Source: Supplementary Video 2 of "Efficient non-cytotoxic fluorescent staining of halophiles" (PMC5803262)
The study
The authors test MitoTracker dyes, cationic dyes normally used on mitochondria, as stains for living salt-loving microorganisms, and use them to look at the shape and behaviour of the archaeon Halobacterium salinarum, which is normally rod-shaped.

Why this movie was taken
To follow individual cells closely while EDTA strips their cell wall (S-layer). Cells of strain S9 were stained with MitoTracker Orange CMTMRos, trapped in a thin layer of 2% agar, and kept at 37 °C in an excess of buffer (2 M NaCl, sucrose, glycerol) with 50 mM EDTA. Confocal fluorescence microscopy, 561 nm excitation; observations lasted up to 10 h and the movie was drift-corrected. The yellow-green display colour is the dye. Purple circles are marks added by the authors, not signal. Scale bar 20 µm. A clock is printed, but its units and frame interval are not stated, and a frame near the end of the file reads 00:00, so it may restart. The match to this file rests mainly on its label.

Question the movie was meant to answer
What happens to the shape, number, size and movement of stained objects when cells held in agar are exposed to EDTA?

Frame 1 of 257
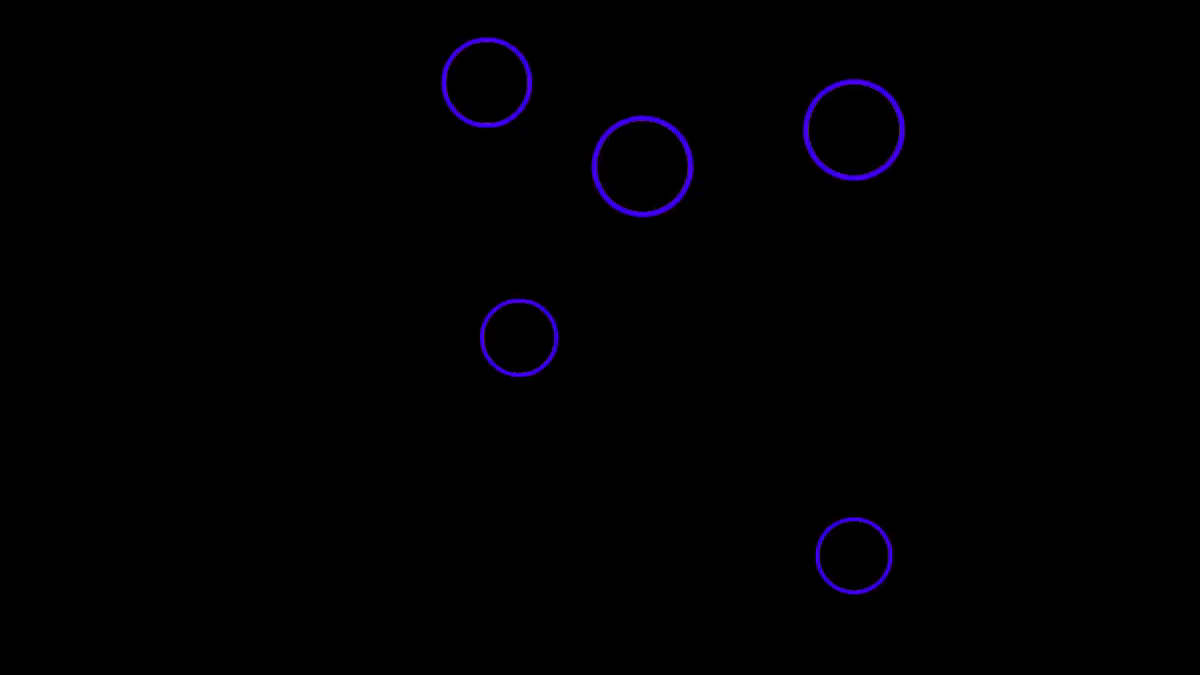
The system is Halobacterium salinarum, an archaeon that lives near salt saturation and balances the outside salt with molar potassium chloride in its cytoplasm. Its wall is a single S-layer, a lattice of glycoprotein anchored in the membrane and, as known from other work, held together by divalent cations, mainly magnesium. With no rigid peptidoglycan beneath it, this lattice is thought to help the cell keep its rod shape. EDTA chelates those cations, so the lattice should loosen and leave the membrane to round up under tension into a spheroplast; the sucrose and 2 M NaCl presumably limit osmotic bursting. MitoTracker Orange, a cationic dye, is drawn into living cells by their inside-negative membrane potential, and its chloromethyl group can bind protein thiols, so retained dye may mark cell bodies even after the potential falls. The agar should restrain cells enough to follow each one as its wall fails.

No cell can be assessed yet: the frame holds no visible dye signal, even inside the five rings, which the authors drew, presumably around sites to watch. This is probably a title-like or blank opening frame, so it says nothing about whether cells are absent, unstained or already altered, and the starting shape remains unknown.

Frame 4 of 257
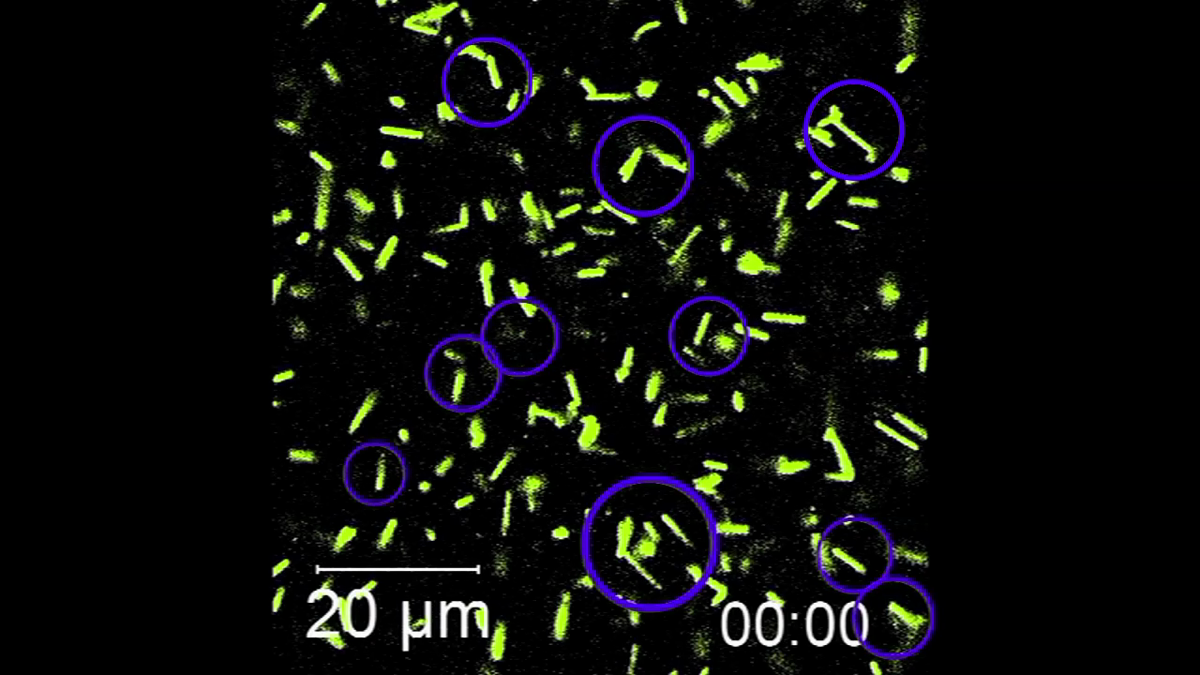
Most *H. salinarum* cells still have their rod shape at the clock's zero, so the S-layer is probably still holding the membrane in an elongated form against its tendency to round up. Straight, stained rods, mostly about 2–6 µm long, lie at many angles in the agar, which fits cells immobilised in a thin three-dimensional layer. The faint, fuzzy ones are probably above or below the focal plane. The sudden appearance of cells marks the start of the recording, not dye uptake, and confirms that the earlier frames were blank.

Several cells form V or hooked shapes, which could be touching neighbours, bent rods or daughters still joined after division. A few compact, round bodies could be rods seen end-on, clumps, or cells that EDTA has already begun to round, since exposure may predate the clock. The dye shows that the cells were stained, but the near-saturated display does not let us compare membrane potentials.

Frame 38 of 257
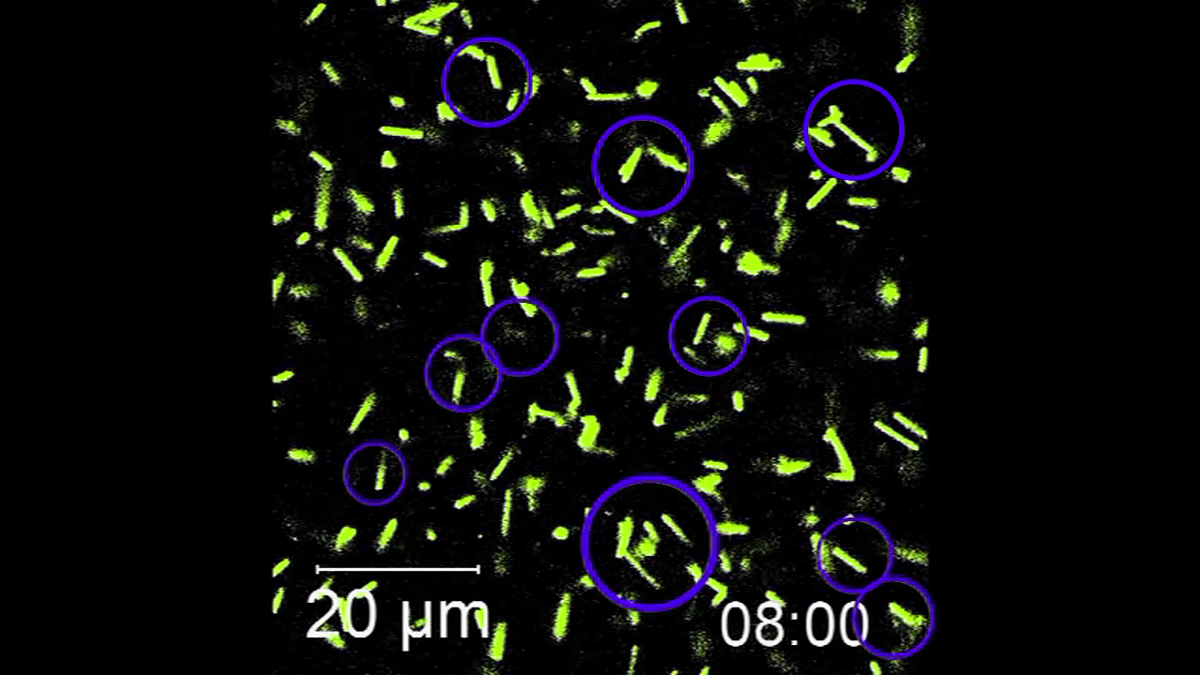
The rods have not yet responded visibly to EDTA: from 00:00 to 08:00 on the clock, each cell that can be followed keeps its length, angle and neighbours, and none rounds up, swells or disappears. The S-layer, or whatever else holds the rod shape, therefore still resists the membrane's tendency to become spherical. EDTA may still be diffusing through the agar, or it may already be removing cations from a lattice that keeps its form until enough contacts are lost. The images cannot separate these, and without clock units the delay cannot be timed.

No cell swims or tumbles, so the agar is holding the cells in place. The V-shaped pairs keep their angles, which argues against brief encounters between moving cells but not against bent or joined cells. The compact bodies are also unchanged, so they are not visibly rounding now. Stain stays in the cells, with no obvious sign of lysis.

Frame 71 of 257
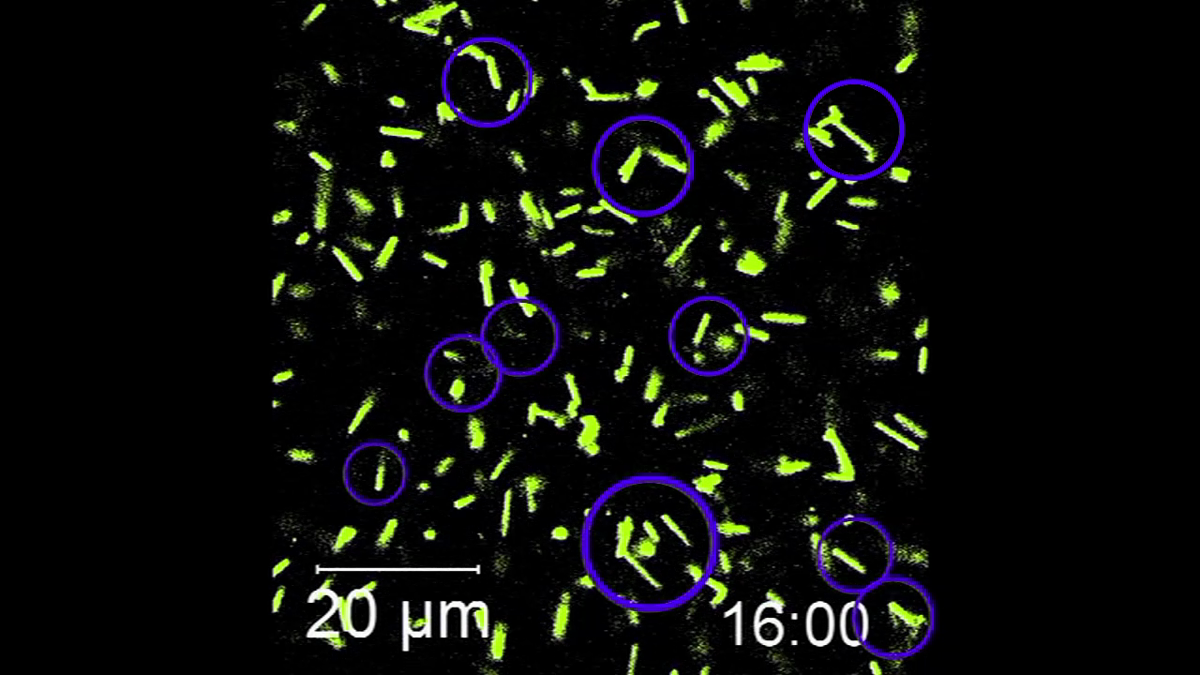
A few *H. salinarum* cells now give up their rod shape, while most still hold it. A small rod beside a larger straight one becomes a compact spot by 10:00. A thin rod projecting from a central clump gives way by 13:00 to a rounded body at its attached end. The ringed rod left of centre is still elongated at 14:00 and compact at 16:00. Each change falls between successive views while neighbours stay put, so rotation or focus drift is a weaker explanation, though a single cell tilting end-on cannot be excluded.

This pattern suggests a threshold: EDTA probably removes cations gradually until a cell's S-layer loses enough contacts, then membrane tension draws the cell quickly toward a sphere. Different timing among nearby cells argues against EDTA diffusion alone setting the delay, and may reflect differences in their walls. The rounded bodies keep their dye, so these cells change shape without obvious lysis.

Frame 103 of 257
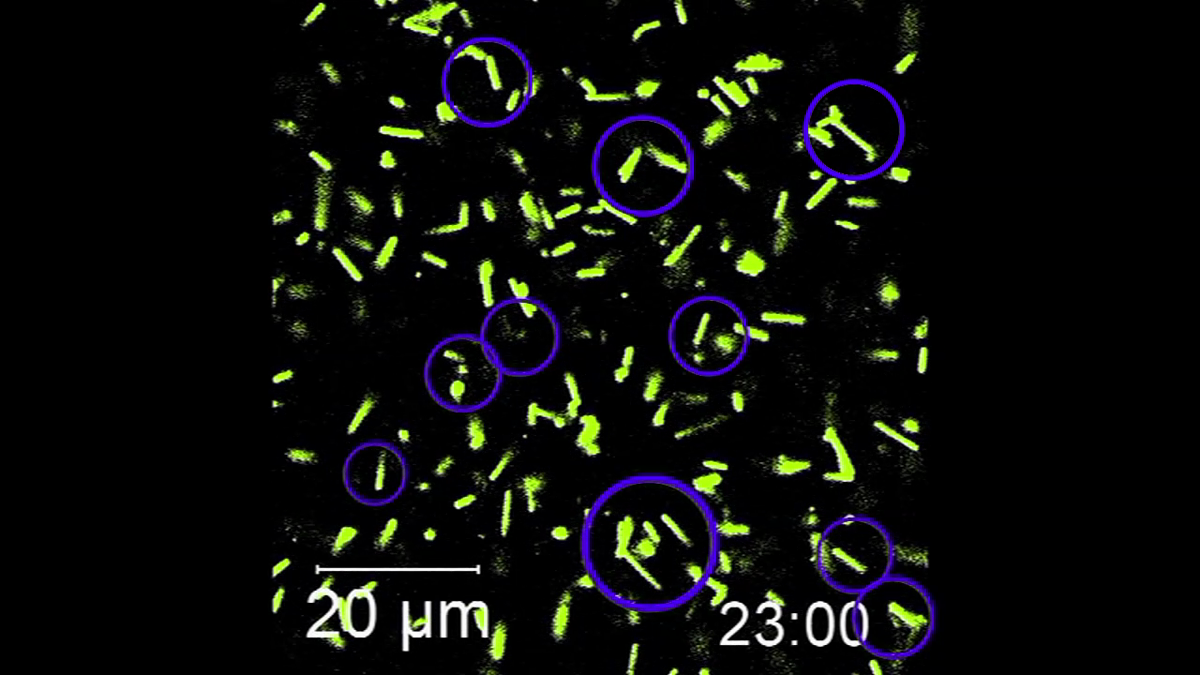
Another *H. salinarum* cell loses its rod shape, supporting the idea that the wall fails abruptly, cell by cell. Near the right edge of the field, two rods lie parallel at 16:00. By 17:00 one, about 5 µm long up to the field's edge, has become a compact body roughly 2 µm across, which then stays unchanged to 23:00. It sits near the former rod's midpoint, so both ends appear to have drawn inward. It is also wider than the rod was, which makes an end-on tilt less likely.

Its partner, only a couple of micrometres away and nearly 7 µm long, remains straight throughout. Both should meet nearly the same EDTA, so the difference probably lies in the cells, such as S-layer integrity or wall age.

In the ring left of centre, the cell that rounded by 16:00 drew toward one end of its old outline. At 23:00 a stained spot about 1 µm across shows at the end it vacated, beside a short neighbour. That place suggests a piece shed by the rounding cell, although material entering focus is still possible. Most other cells remain rods.

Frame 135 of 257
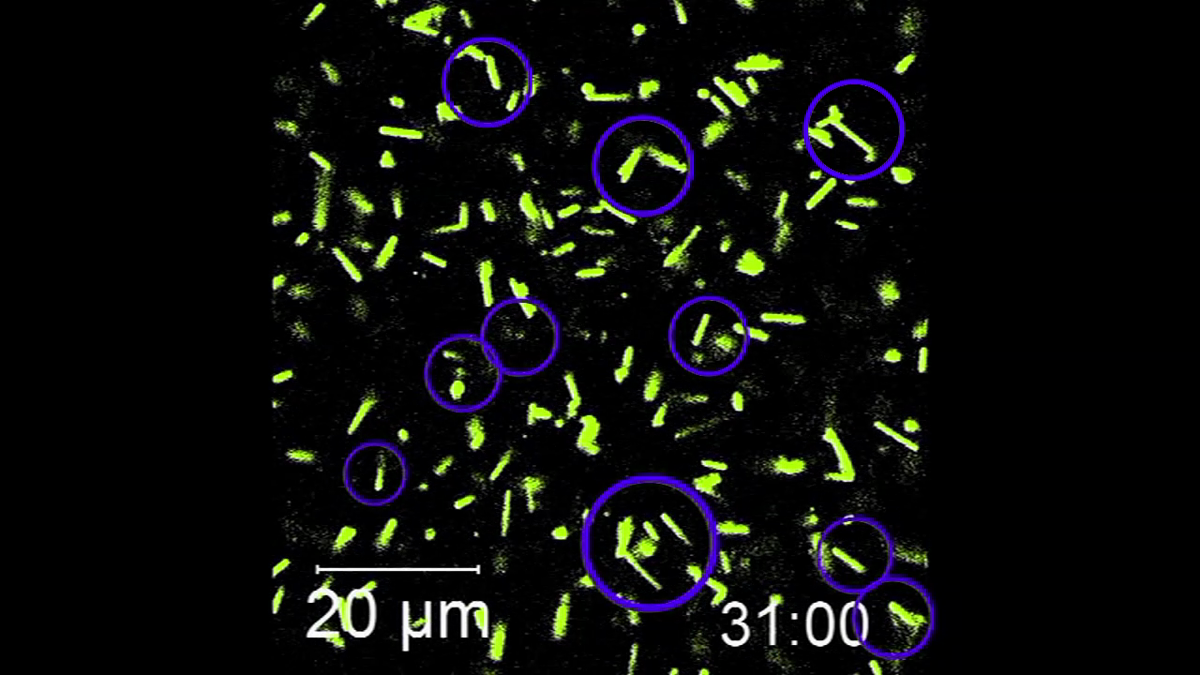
More *H. salinarum* cells lose their rod shape one at a time, with no wave spreading through the agar. A curved cell about 3.5 µm long near the top edge holds its form to 26:00, then is a spot about 1.7 µm across by 27:00. A rod near the right edge becomes compact between 27:00 and 28:00. The scatter again suggests that each S-layer reaches its own breaking point, after which membrane tension probably rounds the cell quickly.

The curved cell rounds as one unit, as a single bent cell would. In an L-shaped group near the top, the short arm is round by 25:00 while the horizontal rod stays straight, so these are probably two abutting cells. In an angular group left of centre, one rod rounds between 30:00 and 31:00 and leaves separate a small body that was already a knob at the corner.

The small spot in the left-of-centre ring moves. It touches the rounded cell at 25:00, lies against the short neighbour at 29:00, and stands between them at 31:00, while both larger bodies stay put. It is probably a microsphere, the authors' name for small spheres that, unlike rods and spheroplasts, are mobile in agar. It may be diffusing in the gap left by the rod.

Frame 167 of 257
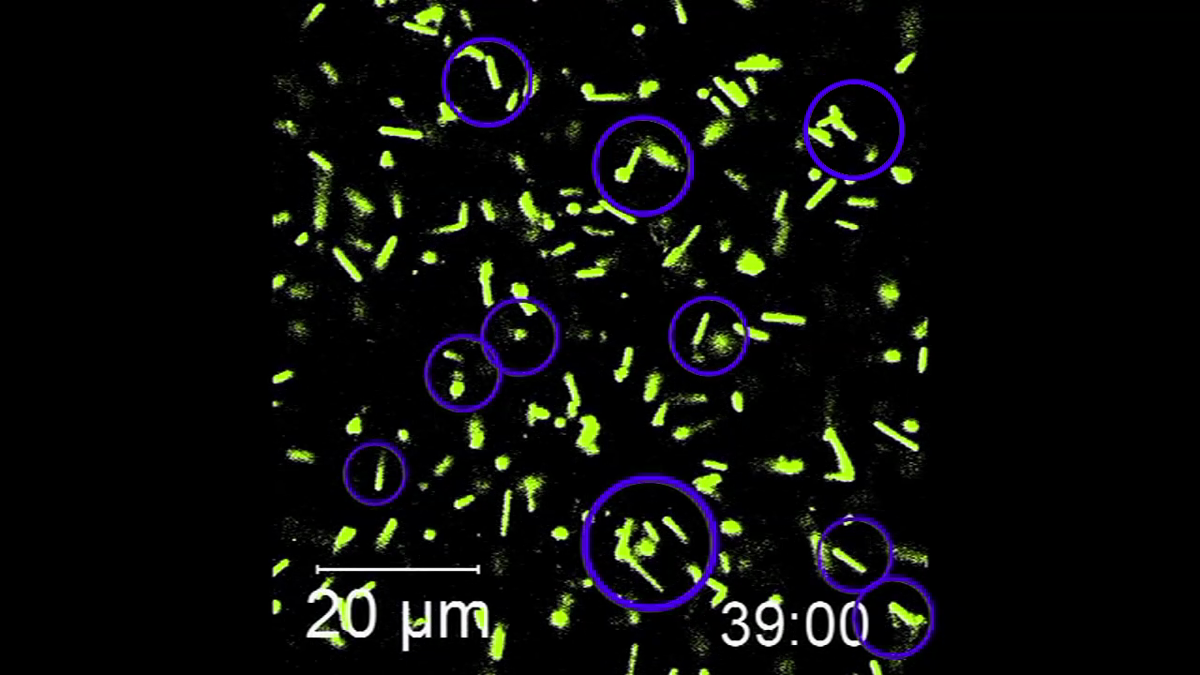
Rounding now spreads to roughly ten more *H. salinarum* cells, faster than before, as would be expected if EDTA has brought more S-layers near their breaking point. Among 47 well-separated rods, seven lose their form in these eight clock steps, against three in all the time before. It remains scattered: a rod beside the large ring shortens from 33:00 and is a sphere by 35:00, and a roughly 5 µm rod at the left becomes a spot between 37:00 and 39:00, while many neighbours stay straight.

Not every cell draws in toward its middle. The dim rod above the large ring gathers into a bright body at one end by 39:00, leaving a faint tail. Its wall may give way locally, letting the membrane and contents bulge out there. In the upper-middle ring a knob also appears at one end of a rod by 39:00, but that end was forked before, so a second, short cell lying against it may be what rounded.

In the upper-right ring, a long rod survives to 38:00 and about half of it remains at 39:00. A faint body at its lost end was there from the start, so it is a neighbour, not a fragment. In the left-of-centre ring, the mobile small body lies beside the upper neighbour at 37:00 and near the rounded cell by 39:00.

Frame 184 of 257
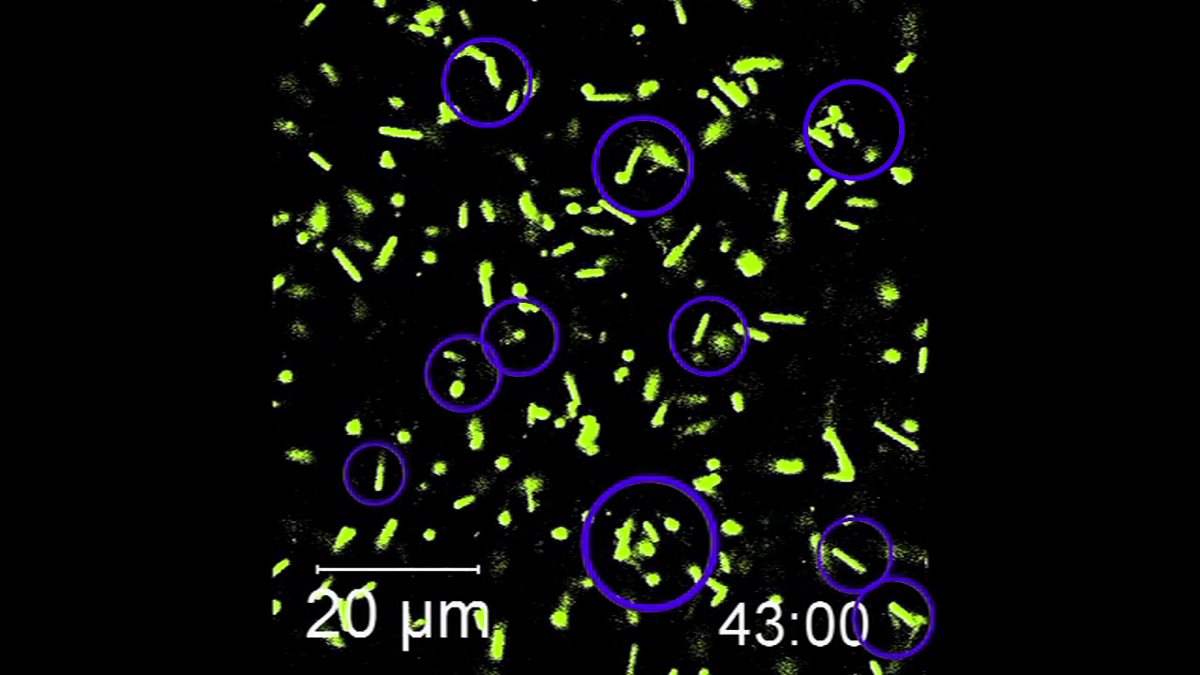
The rods continue to round, and several are now caught midway, so I should correct my picture of abrupt collapse: some *H. salinarum* cells take several clock steps. A rod about 5 µm long left of the large ring shortens from 40:00, is stubby and wider at 41:00, and is nearly spherical by 43:00, as membrane tension pulling on a gradually yielding S-layer would do.

Inside the large ring, a thin rod develops a knob near its outer end at 40:00, its stalk still extended; by 41:00 only a sphere remains there. Its wall probably failed first at that end, letting the contents drain into the bulge. My earlier example of this, above the ring, is weaker: its bright body fades while a dim rod-like trace remains, perhaps through focus loss or lysis of a second cell.

More mobile small bodies appear beside cells that have changed shape. In the second left-of-centre ring, spots stand next to a newly rounded body at 41:00–43:00 and have gone by 44:00; in the upper-middle ring, two isolated spots lie beside the forked pair at 42:00. Shedding of surplus membrane could supply them. Above the large ring, one apparent rod becomes two adjoining spheres by 41:00, suggesting end-to-end cells, late division or fragmentation. Many straight rods still persist.

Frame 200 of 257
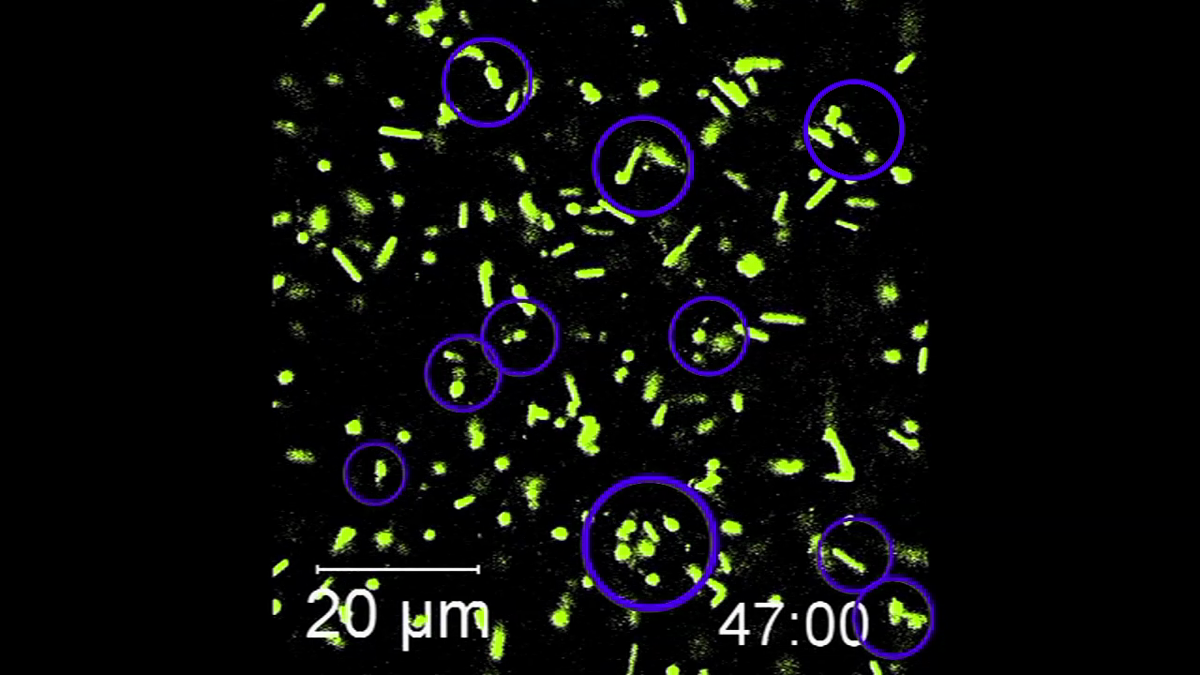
Rounding *H. salinarum* cells now often leave small bodies behind that move, as might be expected if a sphere needs less membrane than a rod of equal volume and the surplus pinches off. In the ring right of centre, a rod about 4.5 µm long becomes a sphere 1.7 µm across between 44:00 and 45:00. A microsphere little more than half a micrometre across then stands in the vacated half of the rod's outline and shifts by about 0.4 µm between 46:00 and 47:00, while the sphere does not move. The rod may have left a channel in the gel in which small bodies can diffuse. In the upper-right ring, specks likewise change places along the line of the lost half-rod.

Longer shapes resolve into several bodies. An elongated mass in the large ring becomes two spheres by 45:00. In the upper-left ring, the straight arm of a bent pair shortens abruptly at 44:00 and stays plump, with small spots coming and going where its end had been; the other arm does not change, so these were probably two cells.

The horizontal rod of the L-shaped group shortens at 44:00 and is compact by 45:00 against the sphere that rounded earlier; whether they fused is unclear. The rod near the right edge shrinks from nearly 7 to about 4.5 µm between 46:00 and 47:00, caught midway. Neighbouring straight rods still resist.

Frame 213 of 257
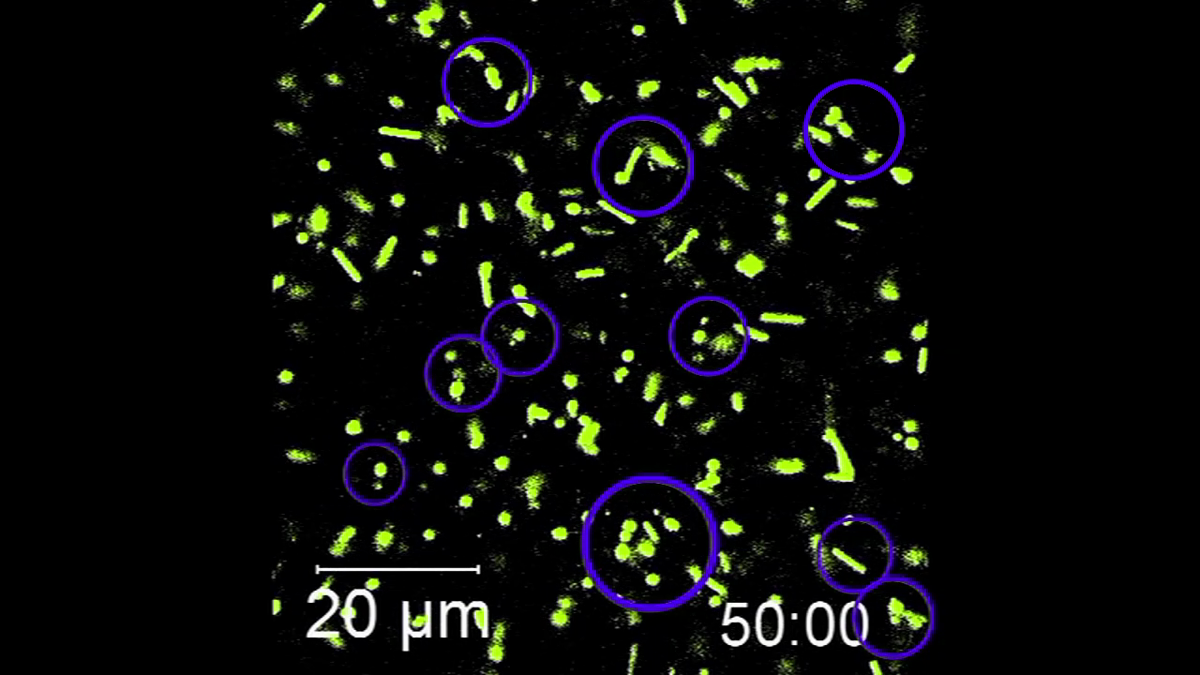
*H. salinarum* rods continue to give way, and several now yield two or more stained bodies, so the number of bodies rises as cell shape is lost. Above the large ring, a kinked rod about 5 µm long is intact at 48:00, divided by a gap at 49:00, and two separate spheres by 50:00. The shrinking rod near the right edge ends by 48:00 as a sphere about 1.6 µm across with a 1 µm companion, and neither then moves. Below the upper-right ring, another rod bends at 48:00 and is two spheres by 49:00, in line with a dimmer body already there.

A long membrane cylinder freed from its S-layer may pinch before it can round as one. Two daughters joined end to end would look similar, most plausibly in the kinked rod; the right-edge rod had looked straight and single.

The smaller bodies behave differently. In the lower-left ring, a spot under 1 µm across is separate from its newly rounded cell at 48:00, barely visible at 49:00 and separate again at 50:00, and in the ring right of centre one keeps shifting inside the former rod's outline. These mobile microspheres are probably shed pieces small enough to diffuse in spaces that hold the larger spheres still.

The hook beside the large ring resolves into a straight rod and a sphere, suggesting two abutting cells. Bodies keep their dye, and many straight rods still resist.

